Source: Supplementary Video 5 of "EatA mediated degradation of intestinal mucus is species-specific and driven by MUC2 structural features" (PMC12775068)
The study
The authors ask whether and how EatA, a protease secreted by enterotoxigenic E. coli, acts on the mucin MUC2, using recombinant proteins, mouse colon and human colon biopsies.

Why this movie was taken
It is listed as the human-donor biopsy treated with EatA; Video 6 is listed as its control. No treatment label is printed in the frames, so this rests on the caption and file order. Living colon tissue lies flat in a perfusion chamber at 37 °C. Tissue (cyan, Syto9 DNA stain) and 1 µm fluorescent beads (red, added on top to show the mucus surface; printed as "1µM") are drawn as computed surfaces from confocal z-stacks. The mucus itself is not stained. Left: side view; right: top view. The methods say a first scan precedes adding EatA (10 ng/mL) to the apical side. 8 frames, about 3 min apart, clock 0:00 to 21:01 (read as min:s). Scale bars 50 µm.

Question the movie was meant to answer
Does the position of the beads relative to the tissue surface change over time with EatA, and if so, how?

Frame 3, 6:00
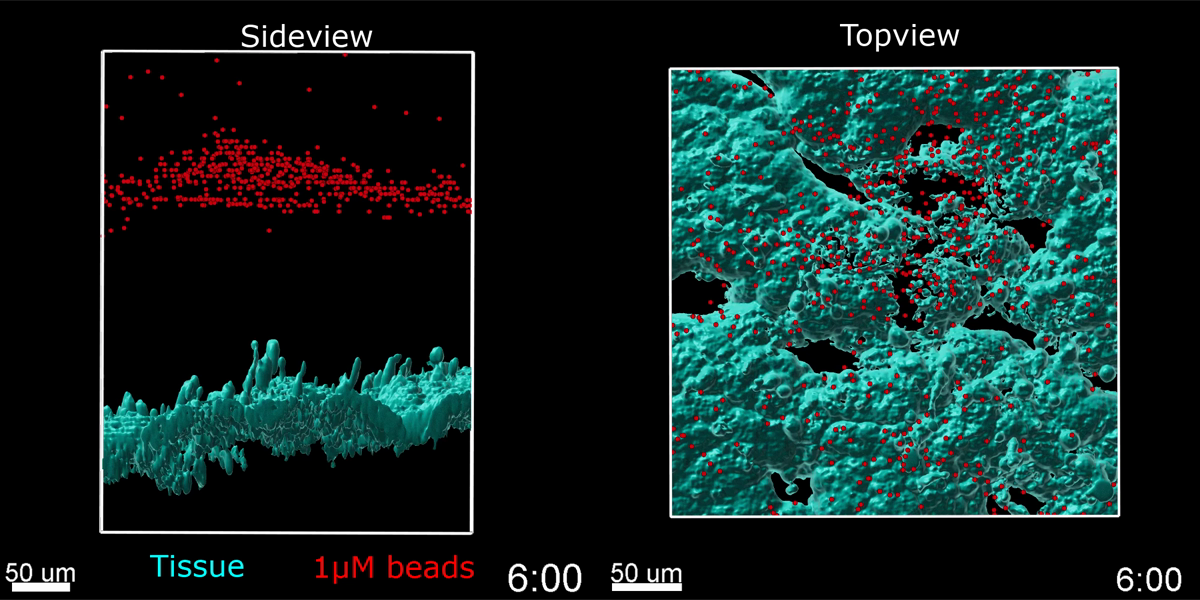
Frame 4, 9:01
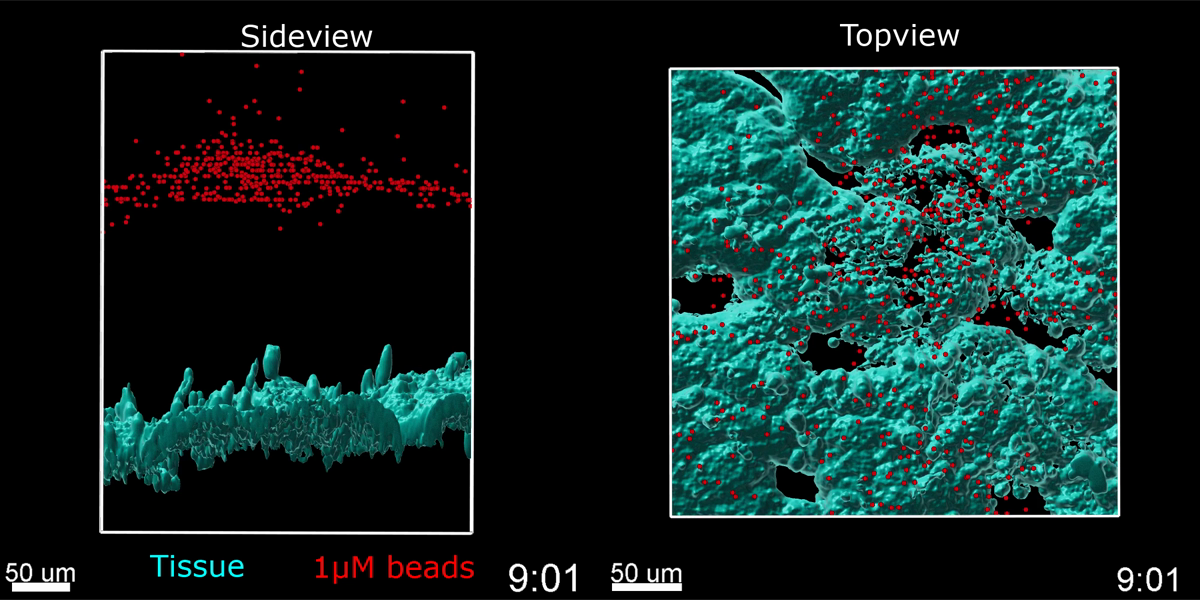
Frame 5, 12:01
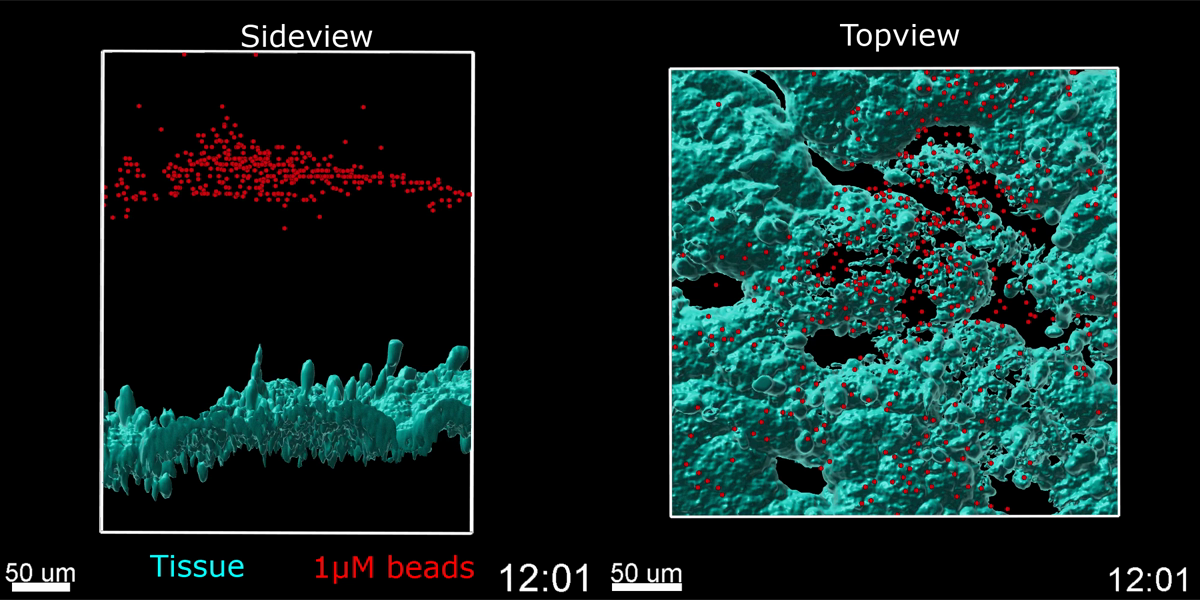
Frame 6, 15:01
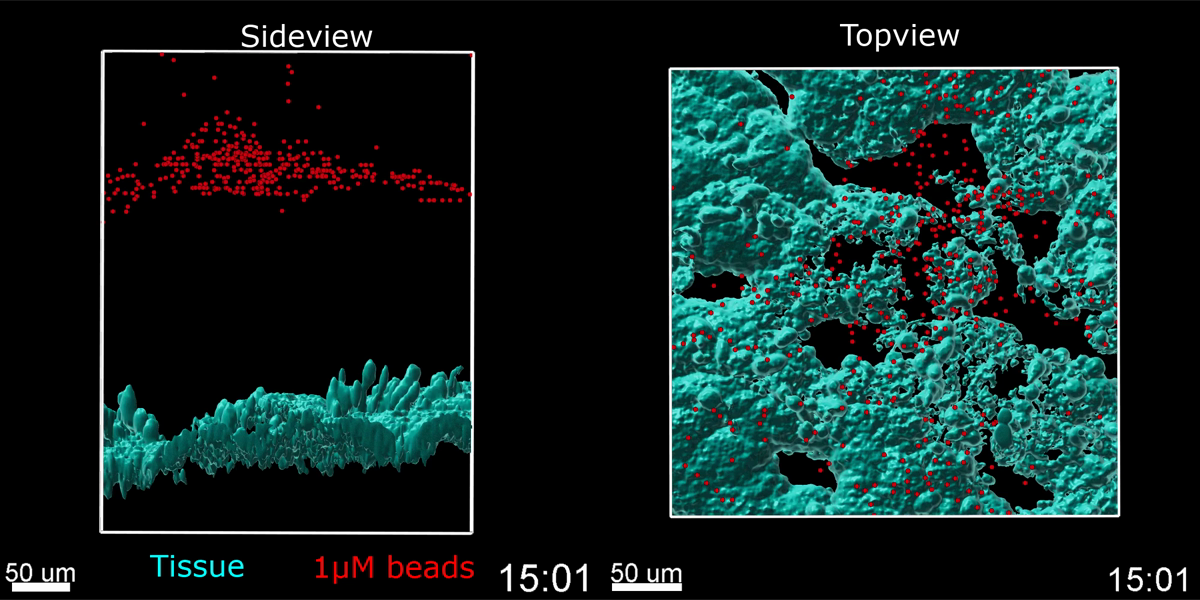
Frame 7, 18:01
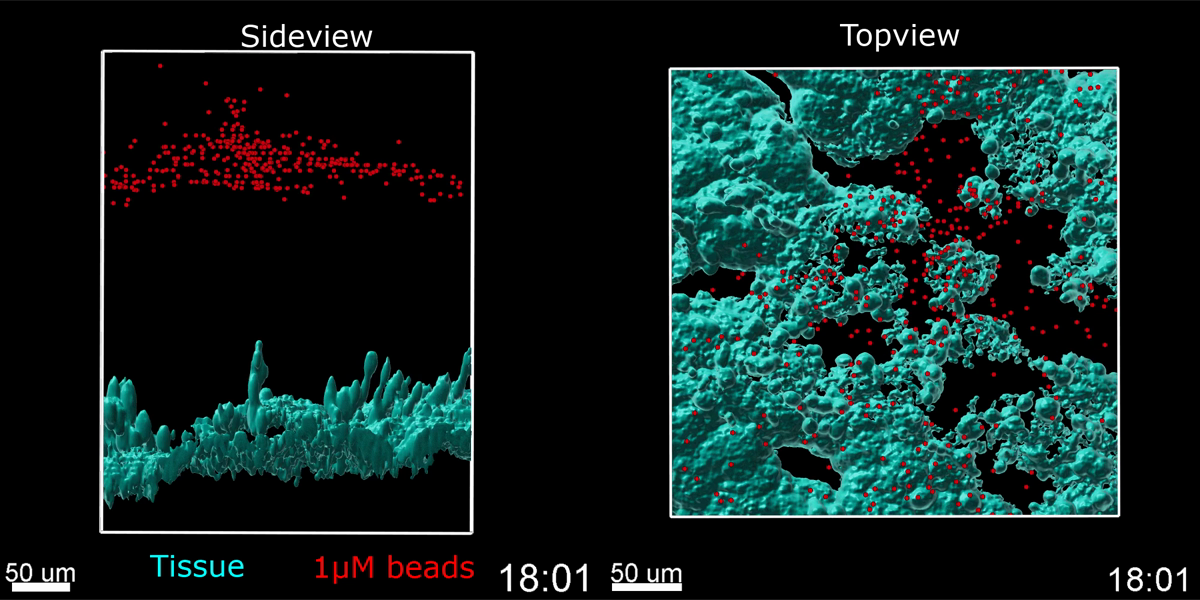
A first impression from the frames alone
Bead crest, recurring tissue projection and bead-dense island line up, as if one site is pushing mucus upward. Seen: from 6:00 the broad bead dome narrows to a peak. A pointed tissue projection stands nearly beneath it at 6:00, 9:01, 12:01 and, tallest, at 18:01; it is short or absent at 15:01 and gone at 21:01. From above, a rounded patch about 55 µm wide carries a dense bead cluster at 12:01-18:01 and also disappears by 21:01. Inference: the side-view horizontal axis seems to match the top-view vertical axis, because the tissue notch at 15:01 and the bead-poor flank then fall at matching positions. Patch, projection and crest would then overlap. Established: crypt goblet cells can discharge mucus as local plumes. An extruding crypt plug or cell aggregate could lift the gel here in pulses, which an average bead-tissue distance would hide. Chance overlap of objects projected along the line of sight remains possible.

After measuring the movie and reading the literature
Bead peak and tissue patch do not coincide
The bead peak and the bead-rich tissue patch seem stacked only because the side view flattens depth; the peak's beads lie mostly beside the patch, and the whole bead layer rises steadily as mucus normally does, in a movie that matches the paper's inactive-enzyme control.

One test could not be run: the depth of the tissue spike cannot be read from these renderings. What follows concerns the bead crest and the patch in one human biopsy.

The first reader proposed that one site pushes mucus upward because crest, spike and patch line up. Each object is visible, but the stacking rests on a wrong axis. In 8 of 8 frames the side view's horizontal axis matches the top view's x axis reversed better than the reader's choice, and individual beads pair only for that axis. The three objects still overlap along x, so depth had to be checked. In 3 of 3 frames with the patch, crest beads pair mainly with beads north of it, not over it (pooled 38.2 against 9.5, CI of difference 9.5 to 47.7). Single frames are individually weak. The test recovers a simulated crest over the patch in 40 of 40 runs. A second measure went against me: beads over the patch are not clearly lower than those to the north (11 µm, CI -6 to 38), and I have withdrawn it as evidence.

The behaviour does not look like local pushing either. The crest rises in 7 of 7 steps, including when the spike is absent, although scans 3 minutes apart cannot exclude faster pulses. The patch spot stays bead-rich after the patch goes. Beads do not spread outward around it. Spikes are common, and only 1 of 5 frames has one closer to the crest than chance. Their tips share a ceiling, so heights are unreliable. An untreated mouse colon shows a lasting bead crest over flat tissue.

What remains is ordinary. All 10 side-view bins rise and the bead-tissue gap grows from 119 to 194 µm, about 3.6 µm/min, near the 4 µm/min cited for human mucus. More than half of this comes from tissue sinking in the box. Beads vanish mainly from one flank, which sharpens the dome. Growth as the cause is inferred, because mucus is unstained, and uneven growth is not excluded.

The source plots the average rise in Fig. 4H, for PMSF-inhibited EatA, at this movie's time points. All three EatA stills in Fig. 4G match Video 6. The captions of Videos 5 and 6 therefore appear swapped, and this movie is most likely the inactive-enzyme control. This is inferred, and my Video 6 gap falls more slowly than the plotted line. It is still the most useful by-product; the focal-push finding should score low.

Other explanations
1. Focal push under the patch (first reader). For: overlap in x; higher crest; patch beads 6-20 µm above the layer median; a spike at the crest x in frame 3. Against: wrong axis (8 of 8 frames), crest beads mainly north of the patch (3 of 3), steady rise, no spreading, patch spot still bead-rich after the patch goes. About 5%.
2. Focal faster mucus growth beside the patch, where the tissue surface opens. For: crest beads concentrate there and rise most. Against: no mucus stain; the layer was domed at 0:00; flank loss raises the peak. About 10%.
3. Rendering only: axial stretching and a tissue-channel ceiling. For: tips share 166-167 µm in 5 of 8 frames and cells are vertically elongated. Explains spike height and flicker, not the bead rise; compatible with the best explanation.
4. EatA effect. Against: Fig. 4G and 4H indicate this movie is the inhibited-enzyme control. About 2%.

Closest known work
Nearest: PMC11045866 (opened): mucus growth from continual secretion and swelling, about 2 µm/min in mice and 4 µm/min in humans, with the same Syto9-and-bead assay. Same: a steady rise. Different: no focal crest in the passages read.
PMC12775068 (source, opened): same experiment; plots the average rise, not its spatial pattern.
PMC13095692 (review, opened): crypt plumes, intercrypt mucus and sentinel goblet cells; local mucus differences are established, but no spike or bead crest in the passages read.
PMC3398881 (search abstract only). PMC8542866 (intercrypt goblet cells) could not be opened.
Left as new: nothing established; only an untested hint of uneven growth, and the apparent caption swap.

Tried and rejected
Side x = top y, top x and reversed y as axis matches (rejected). Spike timing as driver of crest height (rejected). Patch as bead attractor (rejected). Radial spreading (not found). My own earlier contrast of patch beads (+6 µm) with beads north of it (+22 µm) pooled frame 8, where the patch is absent, and clipped negative values; redone without both it is 11 µm, CI -6 to 38, so it is withdrawn as evidence. Automatic patch segmentation failed (patch merged with main tissue), so patch centres were set by eye. First drift script crashed, rerun; bead shifts between frames 1 and 2 were too weak to trust.

